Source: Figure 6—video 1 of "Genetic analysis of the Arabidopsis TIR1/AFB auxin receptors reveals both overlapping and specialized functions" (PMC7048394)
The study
The authors made Arabidopsis thaliana lines carrying all combinations of mutations in the six TIR1/AFB auxin co-receptor genes, and examined what each gene does in development and in responses to the plant hormone auxin (IAA is the main natural form).

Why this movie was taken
It belongs to an assay of short-term root growth in which different genotypes are compared with and without auxin; this is the wild type. Two panels side by side, each with one root tip: left, mock (DMSO, the solvent); right, 10 nM IAA, as labelled. Five-day-old seedlings were moved (within 45–60 s) into chambers with agar medium already containing DMSO or IAA, and imaged with a 4x lens. Images are greyscale; no fluorescent marker is mentioned. One image every 25 s for 20 min, about 50 images; the file repeats frames (149 frames, about 50 distinct). No clock is printed. Scale bar 100 µm.

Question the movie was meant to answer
How does the length of a wild-type root tip change over 20 min on IAA compared with mock medium?

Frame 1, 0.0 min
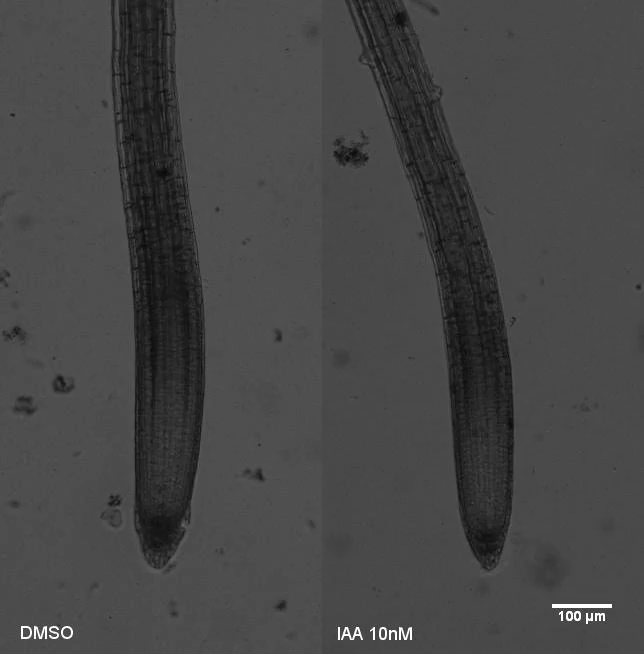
Each root tip is a growth engine. Under the tapering cap, which shows rows of columella cells, the meristem packs small dividing cells into files. Farther shootward, these cells lengthen as turgor stretches walls loosened in an acidic apoplast. Because the older root is anchored, this elongation pushes the whole meristem and cap forward, so tip advance mostly reports expansion farther back, with division adding little over 20 min.

In both roots, finely textured meristem gives way to longer cells with widely spaced cross-walls. The IAA root also bears small epidermal bulges about 0.8 mm from its tip, probably young root hairs, marking where elongation is ending. On the mock root, ragged flank cells look like cap cells being shed, a normal process.

The experiment asks how quickly added auxin changes this expansion. TIR1/AFB receptors bind auxin together with Aux/IAA repressors, leading to repressor degradation and altered transcription. In other work, auxin also slows roots within a minute or so, too fast for new gene expression, with membrane depolarisation, calcium entry and apoplast alkalinisation.

Both tips look intact and turgid. The treated root has already met IAA during mounting, so this is not a pre-auxin baseline, and one frame cannot reveal either growth rate.

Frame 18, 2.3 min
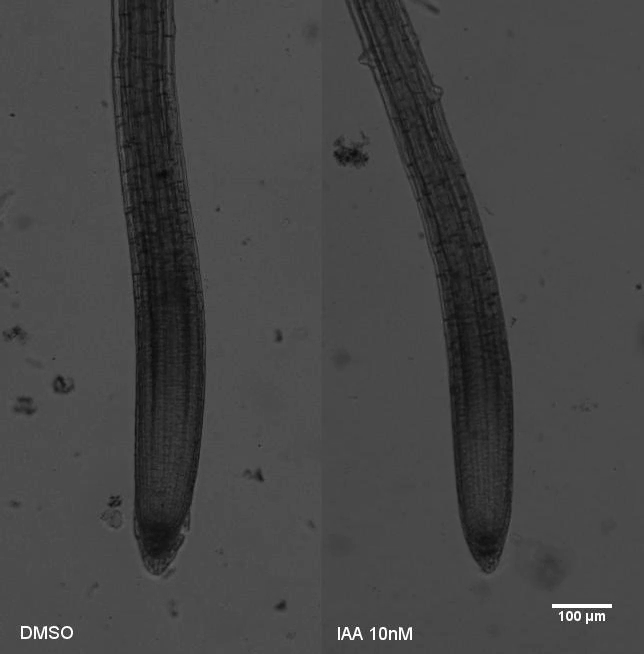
The mock root keeps growing. Its tip has moved about 10 µm into the medium, roughly 4 to 5 µm per minute, while neighbouring particles barely move, so this is growth rather than drift. The loose cells on the cap flank travel with the tip, and tissue up to about 400 µm behind the apex moves forward by the same amount. Movement then falls off shootward, to less than 3 µm near 900 µm, so cells across this long stretch are elongating and pushing cap and meristem ahead of them as a unit, probably by turgor-driven expansion.

The IAA root also advances, but by only about 4 µm, less than half as far. Its epidermal bulges have not shifted along the root, so the older root is anchored and its lengthening occurs between them and the tip. The shortfall is clear, although natural differences between roots could contribute. It fits auxin inhibition already under way, probably by reducing wall extension. The root remains intact and is not fully arrested, so damage is an unlikely cause.

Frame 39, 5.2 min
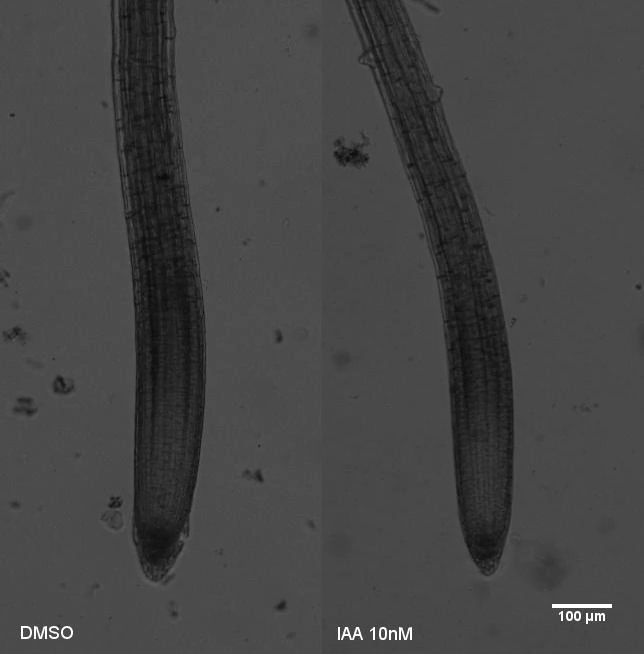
The mock root sustains its growth while the IAA root falls further behind. The mock tip gains roughly another 11 µm in just under 3 min, close to 4 µm per minute, advancing steadily rather than in a burst. Its cap apex and the notch in its peeling flank move forward by about the same amount, and the loose fragment at the tip follows slightly less far. The extension must therefore arise behind the cap, as expected if the elongation zone is pushing it.

The IAA tip advances only about 4 µm, and its rate eases from nearly 2 to about 1.3 µm per minute while its epidermal bulges hold their place along the root. The earlier shortfall has therefore persisted and deepened, strengthening the case for auxin inhibition, although one root per treatment cannot exclude individual variation. Its contour remains smooth, with no shrinkage or visible change in width, arguing against gross turgor loss. Probably, wall alkalinisation is stiffening the elongating cells' walls, but neither pH nor receptor activity is visible here.

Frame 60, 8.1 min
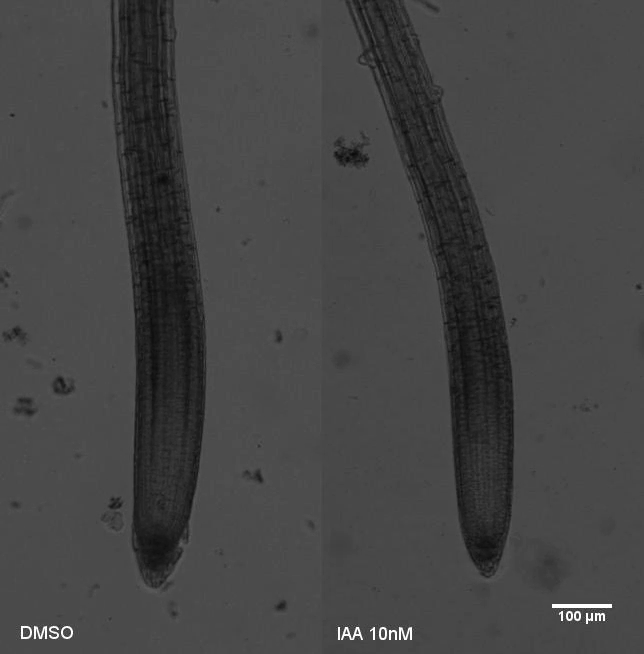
The two roots have settled into different but persistent growth rates. The mock elongation zone keeps driving its tip forward, by about 10 to 11 µm in just under 3 min (roughly 3.7 µm per minute), and the peeling cap cells and loose fragment ride along past nearly stationary debris. This is slightly slower than in the first 2 min, perhaps as the root settles after transfer.

The IAA root gains only about 3 µm, near 1 µm per minute, roughly half its pace at the start of filming and a proportionally larger fall than in the mock root. It has neither recovered nor stopped, so the elongating cells probably retain turgor and some wall yielding, with auxin holding expansion at a low rate. Sustained alkalinisation could do this by reducing the activity of expansins, proteins that loosen acidic walls. In other work, AFB1 is especially important for the fastest inhibition (PMC10414970), but a wild-type root cannot show which receptor acts. Individual differences in growth remain an alternative, since this root was never filmed without IAA.

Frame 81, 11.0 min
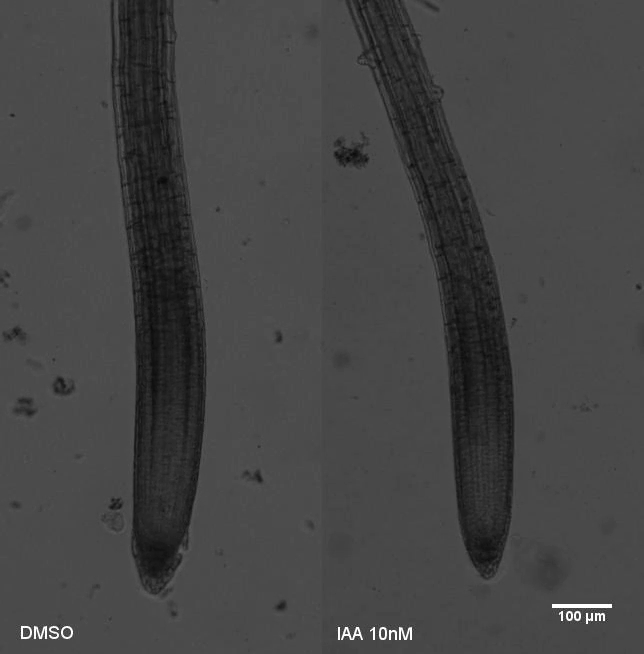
The mock root's elongation zone is still expanding at an essentially unchanged rate, driving the tip forward another 10 to 11 µm in just under 3 min (about 3.5 to 4 µm per minute). The cap apex and peeling flank cells advance together, so there is still no sign that stretching within the cap contributes. On its flank about 0.9 mm from the starting tip position, an epidermal cell that was nearly flat at first now bears a low bulge, probably a root hair beginning.

The IAA root again gains only about 3 µm, near 1 µm per minute. Since filming began, it has grown about a third as far as the mock root. The expanding cells therefore show no adaptation to 10 nM IAA by 11 min, probably because continued hormone perception keeps their walls from yielding. Its epidermal bulges keep their place along the root, but the two first seen have pushed out slightly and a third outgrowth now shows shootward of them, so hair outgrowth probably continues while elongation is restrained. In other work, some auxin-responsive transcripts change within about 10 min, so altered transcription could begin to reinforce the rapid inhibition. The unchanged rate gives no visible sign of such a second phase.

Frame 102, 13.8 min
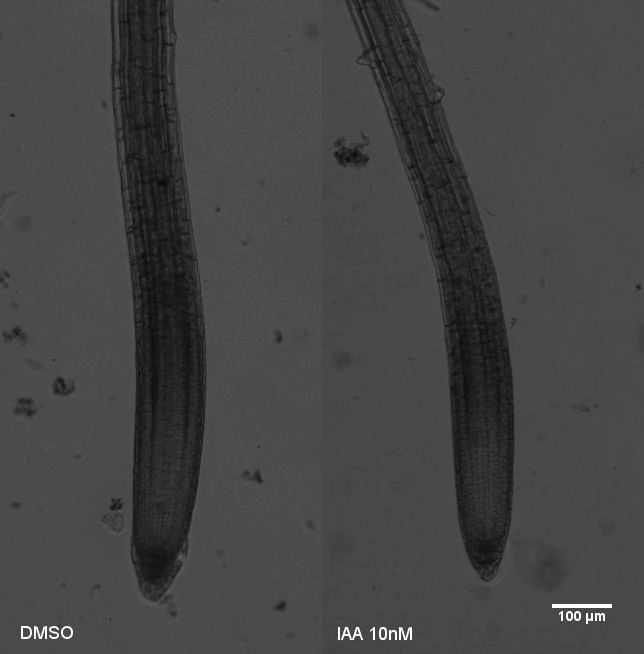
The mock root's elongation zone is still expanding steadily, carrying the tip forward about another 11 µm, close to 4 µm per minute. The cap apex, the peeling flank cells and the trailing loose fragment all advance by similar amounts, and the fragment is closing on a stationary particle ahead. Because this root went through a comparable transfer and keeps its pace, handling or solvent alone is a less likely cause of the treated root's slowness.

The IAA root gains only about 3 to 3.5 µm, a little over 1 µm per minute. It shows neither clear recovery nor further slowing, so auxin probably still holds wall yielding at a low, fairly steady level. Its bulges stay in place along the root while projecting farther from the surface, with the one on the opposite flank from the new outgrowth becoming more pointed, as expected of young root hairs. Neither root develops a new bend, so expansion remains balanced around its circumference. This fits IAA reaching all sides through the medium, unlike gravitropism, where unequal auxin between the two flanks makes them elongate differently.

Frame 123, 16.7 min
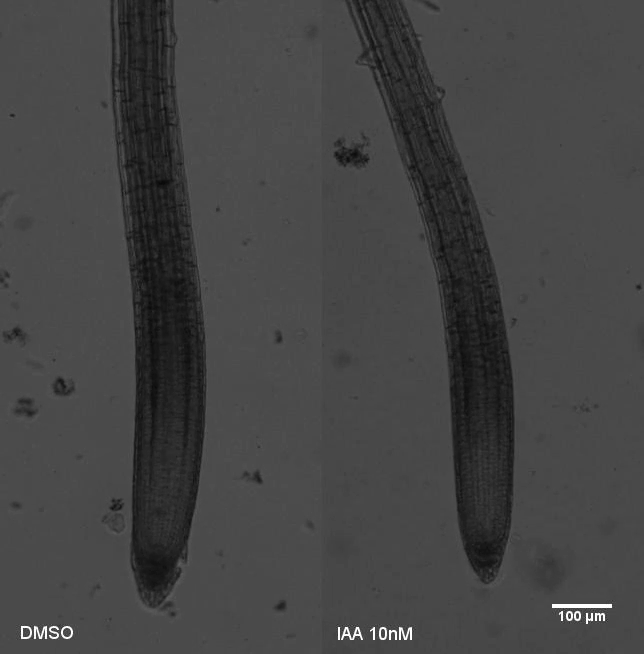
The mock root's elongation zone maintains its pace, pushing the tip another 11 µm or so into the medium (close to 4 µm per minute). The apex and peeling flank advance together, and the loose fragment has now come up beside the stationary particle. Such steady growth requires the expanding cells to keep taking up water and adding wall material while their walls yield.

The IAA root gains just under 4 µm, about 1.3 µm per minute and slightly faster than in the middle of the film. Totals are about 65 µm for the mock root and just over 20 µm for the treated root. The inhibition therefore remains strong but partial at almost 17 min, probably because auxin perception continues while IAA stays in the medium. The small gain in pace leaves the root at about a third of the mock rate, so it is weak evidence of adaptation. Its hair bulges keep projecting farther without moving appreciably along the root. In other work the rapid inhibition is reversible (PMC10264606), acting like a brake; without washout, this movie cannot test that. Any transcriptional contribution by now produces no further slowing.

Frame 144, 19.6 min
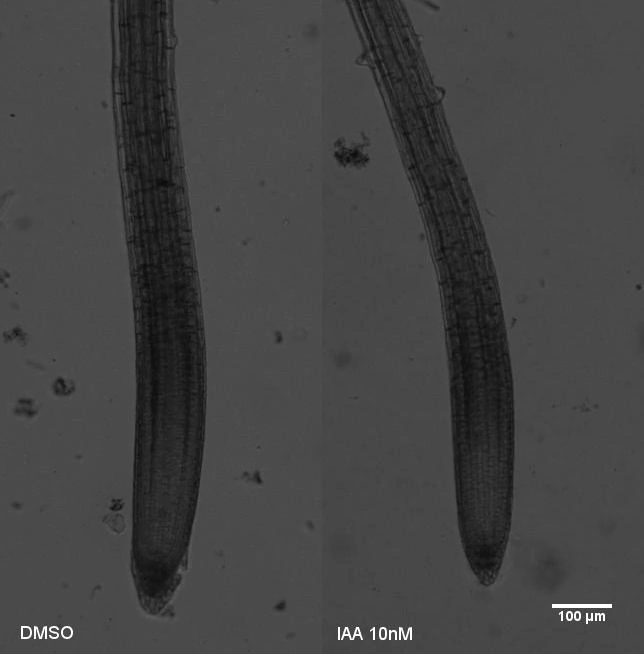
The mock root's elongation zone drives growth to the end of filming without flagging, advancing the tip another 11 to 12 µm (about 4 µm per minute). The cap apex and peeling flank cells keep their spacing as they move, so the cap is still being carried by expansion behind it. The loose fragment now overlaps the stationary particle.

The IAA root gains just under 4 µm, about 1.3 µm per minute. Over nearly 20 min it has lengthened by roughly 25 µm, against about 76 µm for the mock root. Its elongating cells neither escape the inhibition nor stop expanding, fitting a continuing auxin-dependent limit on wall yielding while the hormone remains in the agar. Meanwhile its two main hair bulges have pushed out by about 4 and 6 µm since filming began, so outgrowth of these cells has not been blocked.

The slowdown was already present early in filming, favouring a rapid response over one built solely on new gene expression. Assigning it to particular TIR1/AFB receptors requires mutants, and excluding natural variation requires more roots.

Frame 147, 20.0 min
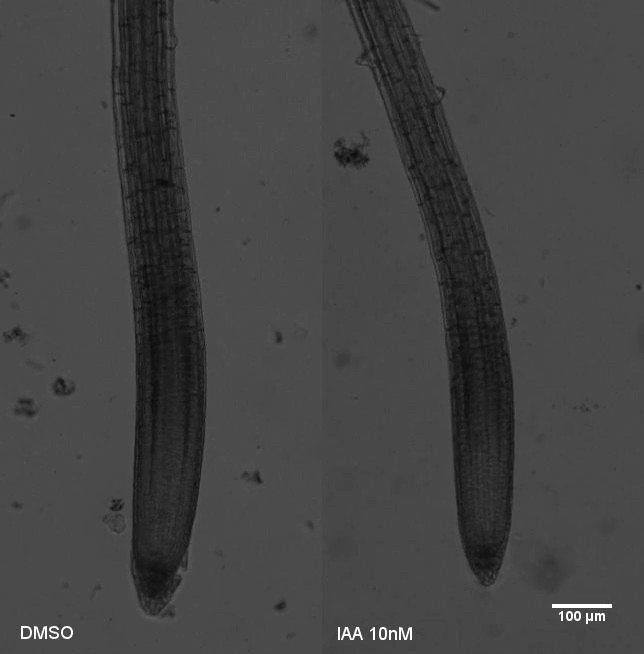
Over these last 25 s or so, the mock root's elongation zone is still pushing the tip forward. The cap apex and the peeling flank cells shift together by about 1.5 µm, against debris that stays put. That is what a steady 4 µm per minute predicts, so expansion shows no sign of stalling as filming ends.

The IAA root's tip and meristem advance together by about half a micrometre, while its epidermal bulges and the debris hold position. The step is very small, but it matches the 1.3 µm per minute of the preceding minutes. Its elongating cells are therefore probably still expanding slowly, with no sign of a late arrest or a recovery. The partial inhibition described over the full 20 min still stands.

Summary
A root tip advances because turgor stretches cells in the elongation zone, pushing meristem and cap forward from the anchored older root. Auxin slows this expansion. In other work, TIR1/AFB-dependent inhibition begins within about two minutes, alongside membrane depolarisation and apoplast alkalinisation (PMC10264606), neither visible here.

From 0 to 20 min the mock root's elongation zone drove its tip steadily forward at about 4 µm per minute. Gains were near 21 µm by 5.2 min, 43 µm by 11.0 min, 65 µm by 16.7 min and 78 µm by 20.0 min. The cap's peeling cells and apex kept their spacing, so the cap was carried rather than stretched.

The IAA root was already slower by 2.3 min and stayed slow: nearly 2 µm per minute at first, about 1 from 5 to 11 min, then about 1.3. It gained about 25 µm, without full recovery or arrest. Its root-hair bulges kept growing outward meanwhile. Both roots stayed intact, so restrained wall yielding is a more likely explanation than damage.

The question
Over 20 min the mock root tip lengthened by roughly 78 µm and the IAA-treated tip by roughly 25 µm, about a third as much. The 0.0 and 20.0 min frames show this difference most clearly. Those at 5.2, 11.0 and 16.7 min show that it arose early and persisted.

The movie clearly answers the question for these two roots, but only partly for wild type in general. There is one root per treatment, no growth record before IAA, and the hormone was met before filming. It therefore cannot give the response's onset, exclude natural variation or identify the receptor responsible. In the study's companion movie of *afb1-3*, the IAA root grew about three quarters as far as its mock (about 39 against 52 µm), consistent with AFB1 contributing strongly, again from one root each.

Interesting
1. Mock expansion extends farther shootward than IAA expansion. In the mock root, tissue starting about 650 µm behind the tip moved some 40 to 50 µm and tissue near 900 µm still moved nearly 20 µm, so over half of the growth arose behind 650 µm. In the IAA root almost all growth arose within about 700 µm. I am fairly sure of the movements, but not that IAA caused the difference, since the roots may differ in zone length. Tracking cross-walls in many roots before and after IAA would test it.

2. Root-hair bulges keep growing while elongation is inhibited. On the IAA root, two bulges projected about 4 and 6 µm farther by 20.0 min without moving appreciably along the root, and a third outgrowth appeared after about 8 min. A mock bulge also grew, by about 3 µm. This suggests that hair outgrowth and diffuse elongation respond differently to auxin. My confidence is moderate, and lower for the third, since focus could alter its outline. Higher magnification with hairs matched for stage would test it.

3. The IAA root slowed during early filming, then picked up slightly, from nearly 2 µm per minute to about 1 and then about 1.3. This could be the end of response onset followed by slight adaptation. But the mock root shows a weaker early slowing, and the *afb1-3* mock root slows and then speeds up without added IAA, so settling after transfer is a strong alternative. Microfluidic IAA addition during imaging, with washout and *afb1* mutants, would distinguish these.

